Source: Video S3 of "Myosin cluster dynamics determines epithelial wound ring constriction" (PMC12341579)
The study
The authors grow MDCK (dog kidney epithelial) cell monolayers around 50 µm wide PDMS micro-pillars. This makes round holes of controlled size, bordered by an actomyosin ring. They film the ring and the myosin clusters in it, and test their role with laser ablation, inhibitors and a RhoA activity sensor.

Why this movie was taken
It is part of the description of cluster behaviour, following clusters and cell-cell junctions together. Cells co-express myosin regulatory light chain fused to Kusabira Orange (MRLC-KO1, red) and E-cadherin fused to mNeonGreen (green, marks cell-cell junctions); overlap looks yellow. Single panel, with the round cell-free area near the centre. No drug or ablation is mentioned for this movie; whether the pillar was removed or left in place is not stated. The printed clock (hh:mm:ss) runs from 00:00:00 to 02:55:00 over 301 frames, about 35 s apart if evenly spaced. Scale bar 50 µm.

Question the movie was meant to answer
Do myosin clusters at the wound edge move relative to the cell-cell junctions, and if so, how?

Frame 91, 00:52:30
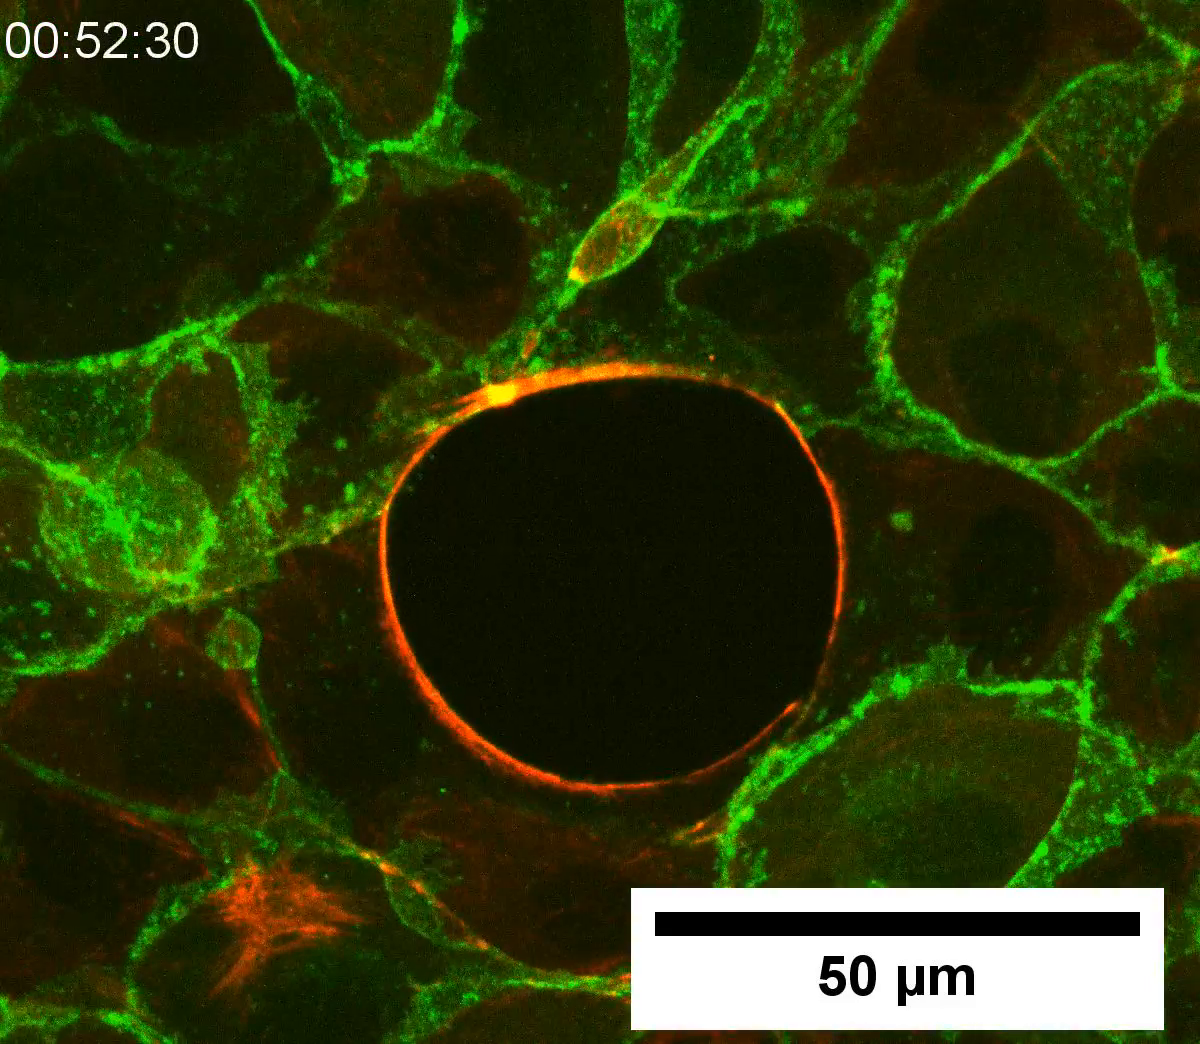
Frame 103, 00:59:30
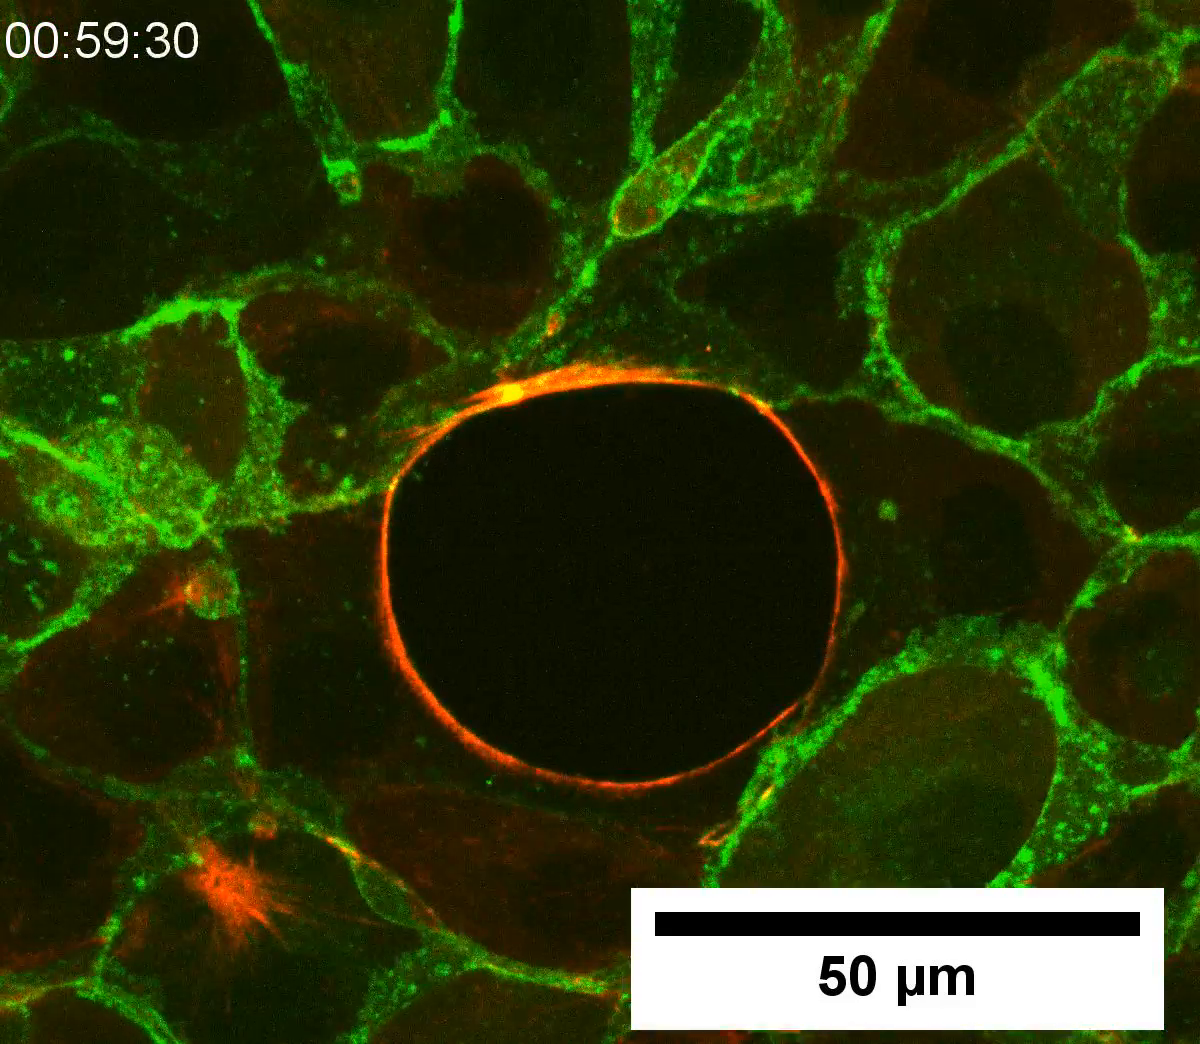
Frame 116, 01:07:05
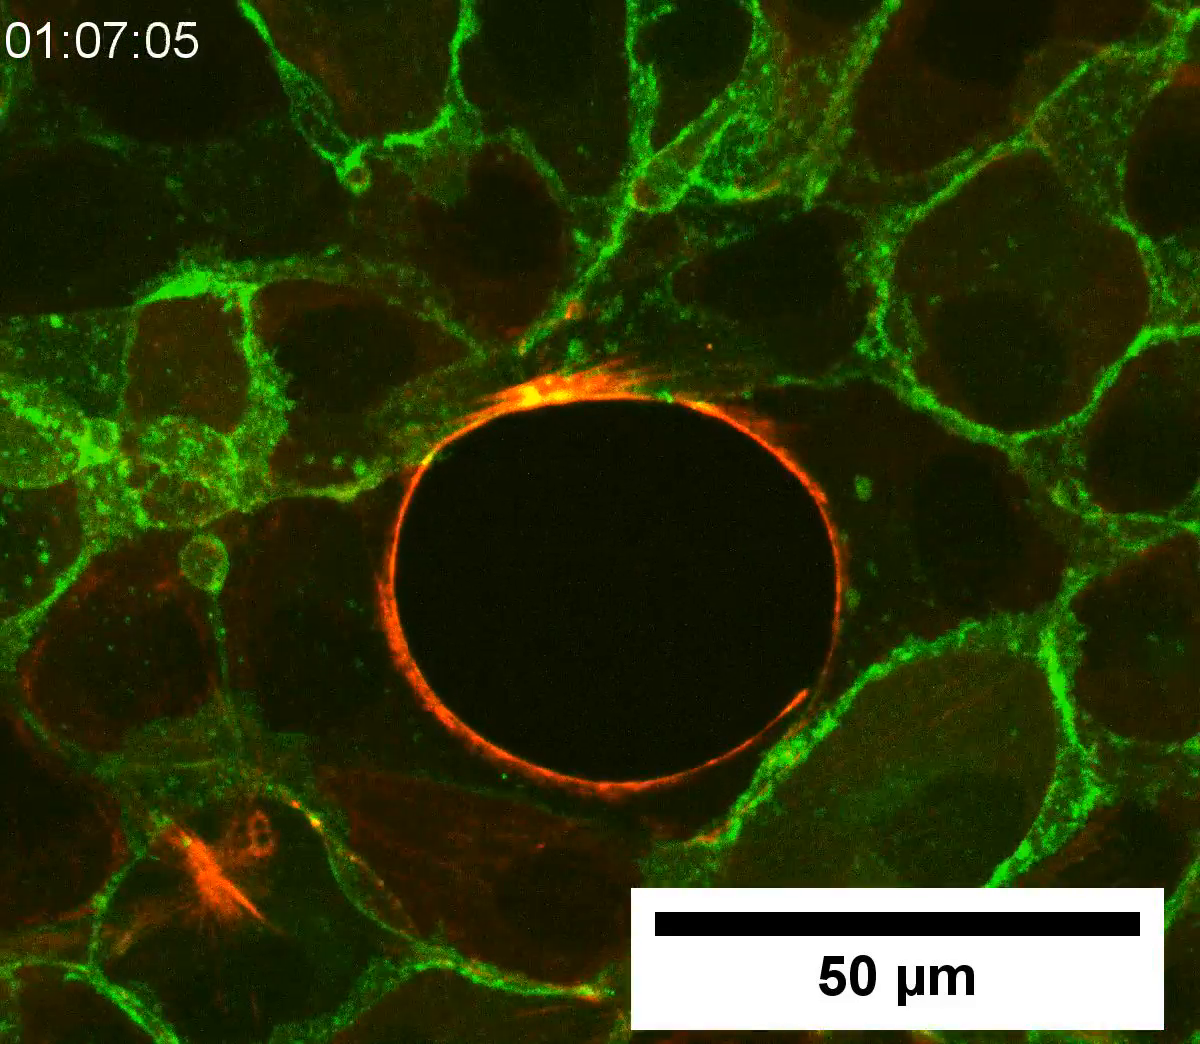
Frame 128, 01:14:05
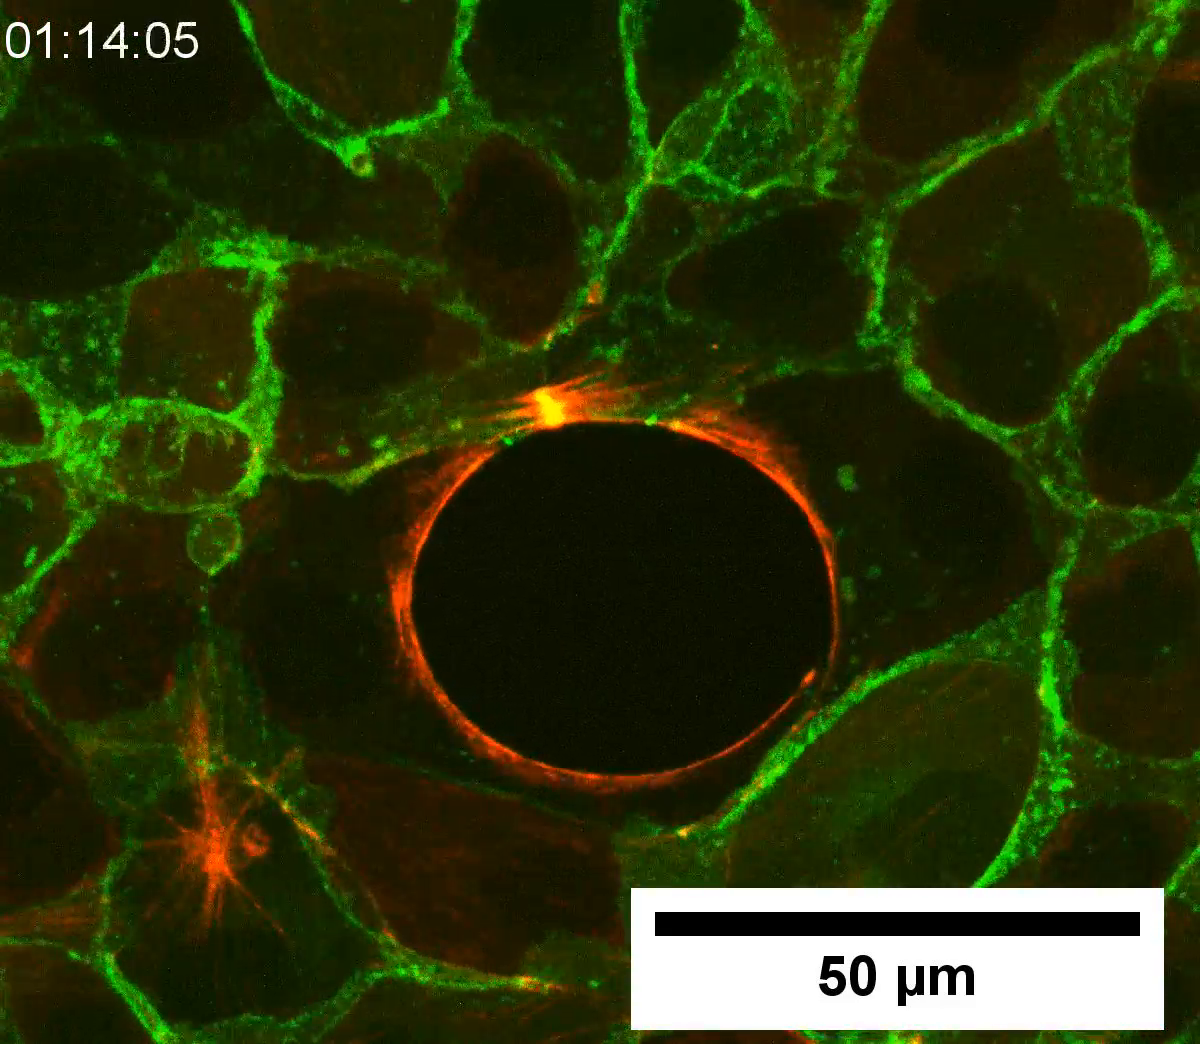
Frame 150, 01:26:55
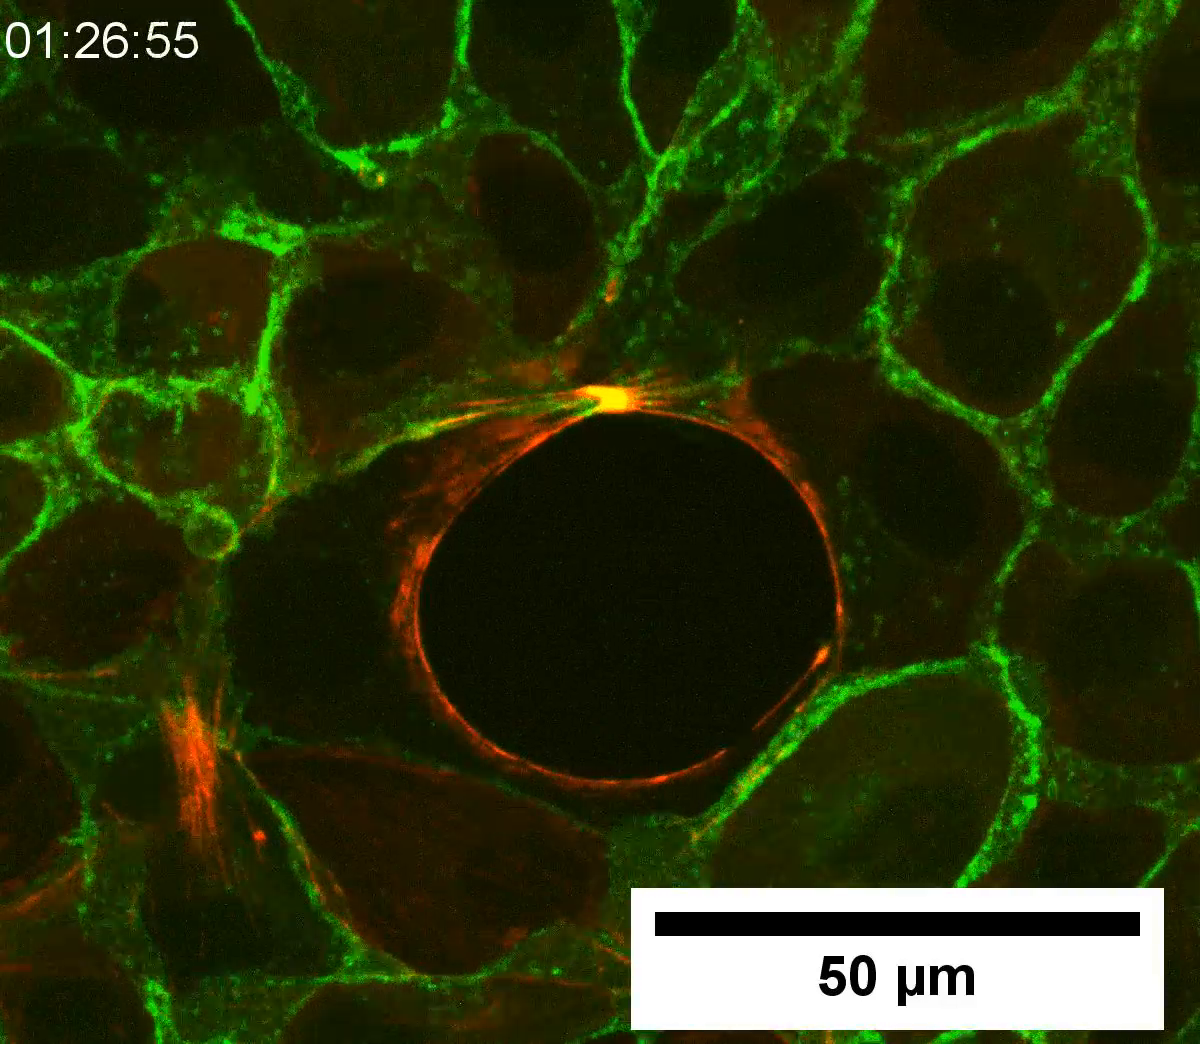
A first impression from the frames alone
Junctions from both sides converge on one myosin cluster, so intervening cells lose their margin. Seen: the left- and right-hand E-cadherin junctions slide toward the same myosin-rich site while the cluster moves less. The margin between them shrinks to a few micrometres although the hole closes little. Inference: the ring has a single contractile pole that takes in margin, so contraction goes into removing member cells rather than closing the hole. Known: purse-string rings usually shorten with closure, and T1-like exchanges occur in epithelia. A pole toward which junctions flow from both sides is not explained by the background.

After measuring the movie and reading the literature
Wound-edge junctions close in on a myosin knot
In the one hole filmed, the cell borders on either side of a bright myosin knot both moved to it over about an hour, so the cells between them went from holding about half of the hole's edge to almost none while the neighbouring cells stretched to meet.

In one event in one hole, cell-cell junctions on both sides of a myosin cluster move to it until the cells between them hold almost no wound edge. The tests that would show cause, ablating this cluster and repeating the kymographs over many holes, cannot be run here. What follows separates what is seen from what is inferred.

Seen: the margin between the two junctions falls from 71 µm at frame 30, half the perimeter, to 45 µm at frame 91 and 4 µm at frame 140. Both sides shorten. The junctions move at 0.5-1.0 µm/min and the cluster at 0.1-0.3. E-cadherin texture between them also flows inward from both sides, which drift cannot produce. The myosin channel agrees clearly only in frames 105-120; in frames 75-105 its right-side flow is near zero or mixed.

The lost edge goes to two places. Between frames 91 and 140 the perimeter shrinks by 18 µm and other cells' edge grows by 23 µm; before frame 91 the neighbours take up all of it. Hole area falls 24% and then nearly recovers, so 'closes little' is true only in net.

The cluster appears around frames 45-60 beside a contact left by a withdrawing spindle-shaped cell, and a thin E-cadherin line later joins it to a three-way vertex. Inferred: a junction-associated contractile node shortens the free margin of the departing cells. Neighbour crawling is the main rival. Fan-like lamellae flank the segment from about frame 118, but margin loss began about 70 frames earlier, and texture beyond the junctions moved inward in frames 105-120. Even contraction of the whole segment is only partly excluded, since right-side speed rises over about 10 µm from the cluster.

The single pole for the whole ring is not supported. One of the two margin exits in this movie, at lower right, happened without a comparable node. None of the five other movies can test the finding, for lack of a junction marker or of duration.

The paper's Figure 1C appears to show this same event, described as a cluster trapped between junctions. The text and supplements read do not report or plot convergence, margin loss or neighbour stretch. The nearest known result opened is myosin-driven shrinkage of junctions to a point around Drosophila wounds (PMC3994776). What remains new is that the free edge itself shrinks toward a lasting cluster. I score it as a new case of a known kind.

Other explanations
1. Neighbours crawl in and displace the cells (about 0.25 as main driver). For: fan-shaped lamellae flank the segment from about frame 118 and neighbours pass under the cluster. Against: margin loss began about 70 frames earlier and E-cadherin texture inside the segment already converged; neighbour texture moved inward, not backward. Caveats: in a check the frames 60-90 windows straddle the junctions, so that part is not clean neighbour evidence; the clean evidence is a check, frames 105-120, and right-side windows of a check, frames 90-120 (MRLC -0.3 to -0.5 µm/min, correlation 0.15-0.49). Earlier crawling without visible fans is not excluded.
2. The whole margin contracts evenly and the cluster is a passive meeting point (about 0.2). For: right-side speed rises with distance over about 10-12 µm, so shortening is distributed, not a point sink. Against: speed levels beyond that and the meeting point stays with the off-centre cluster. Only partly excluded; 6 µm windows blur the gradient.
3. Cells keep a margin at another height: does not explain the convergence, but is unresolved for the last few µm (no z-stack; overlapping strands after frame 134).
4. Drift, splice or segmentation artefact: excluded for the main result.

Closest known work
Nearest: PMC3994776 (opened by passages), Drosophila embryo wounds. Same: myosin-dependent junction shrinkage, several junctions shrinking to one point (rosettes), and cell intercalation near the wound. Differs: the shrinking edges are cell-cell contacts, not free margin, and no long-lived margin cluster is described in the passages read. What is left as new: shrinkage of the free margin itself toward a persistent myosin cluster, with the edge passed to neighbours (1 event).
PMC12341579 (source; opened): Fig. 1C shows the same event but reads it as a trapped cluster.
PMC4309897 (opened by passages): keratinocyte purse-string closure; my search words found nothing on local margin loss.
Abstract only: PMC7810754 (lamellipodia plus discontinuous cables in neighbours of an extruding cell); PMC8887740 (junction slippage model); PMC13404738, PMC5735930 (gap closure).

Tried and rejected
First mmc7 kymographs failed for most rings and were redone with fixed centres; they show clusters merging in at least one ring, which the paper already reports, and cannot show junctions. Myosin amount: rejected, saturated. Backward flow in neighbours: suspected from kymograph texture, not borne out before frame 130; in frames 150-220 the left side gives small outward values (about -0.1 to -0.2 µm/min). A check windows for frames 60-90 straddle the junctions, so they were withdrawn as neighbour evidence. Ablation movies viewed only: too short, other holes, retraction not measured. Point sink versus distributed shortening: not separable.

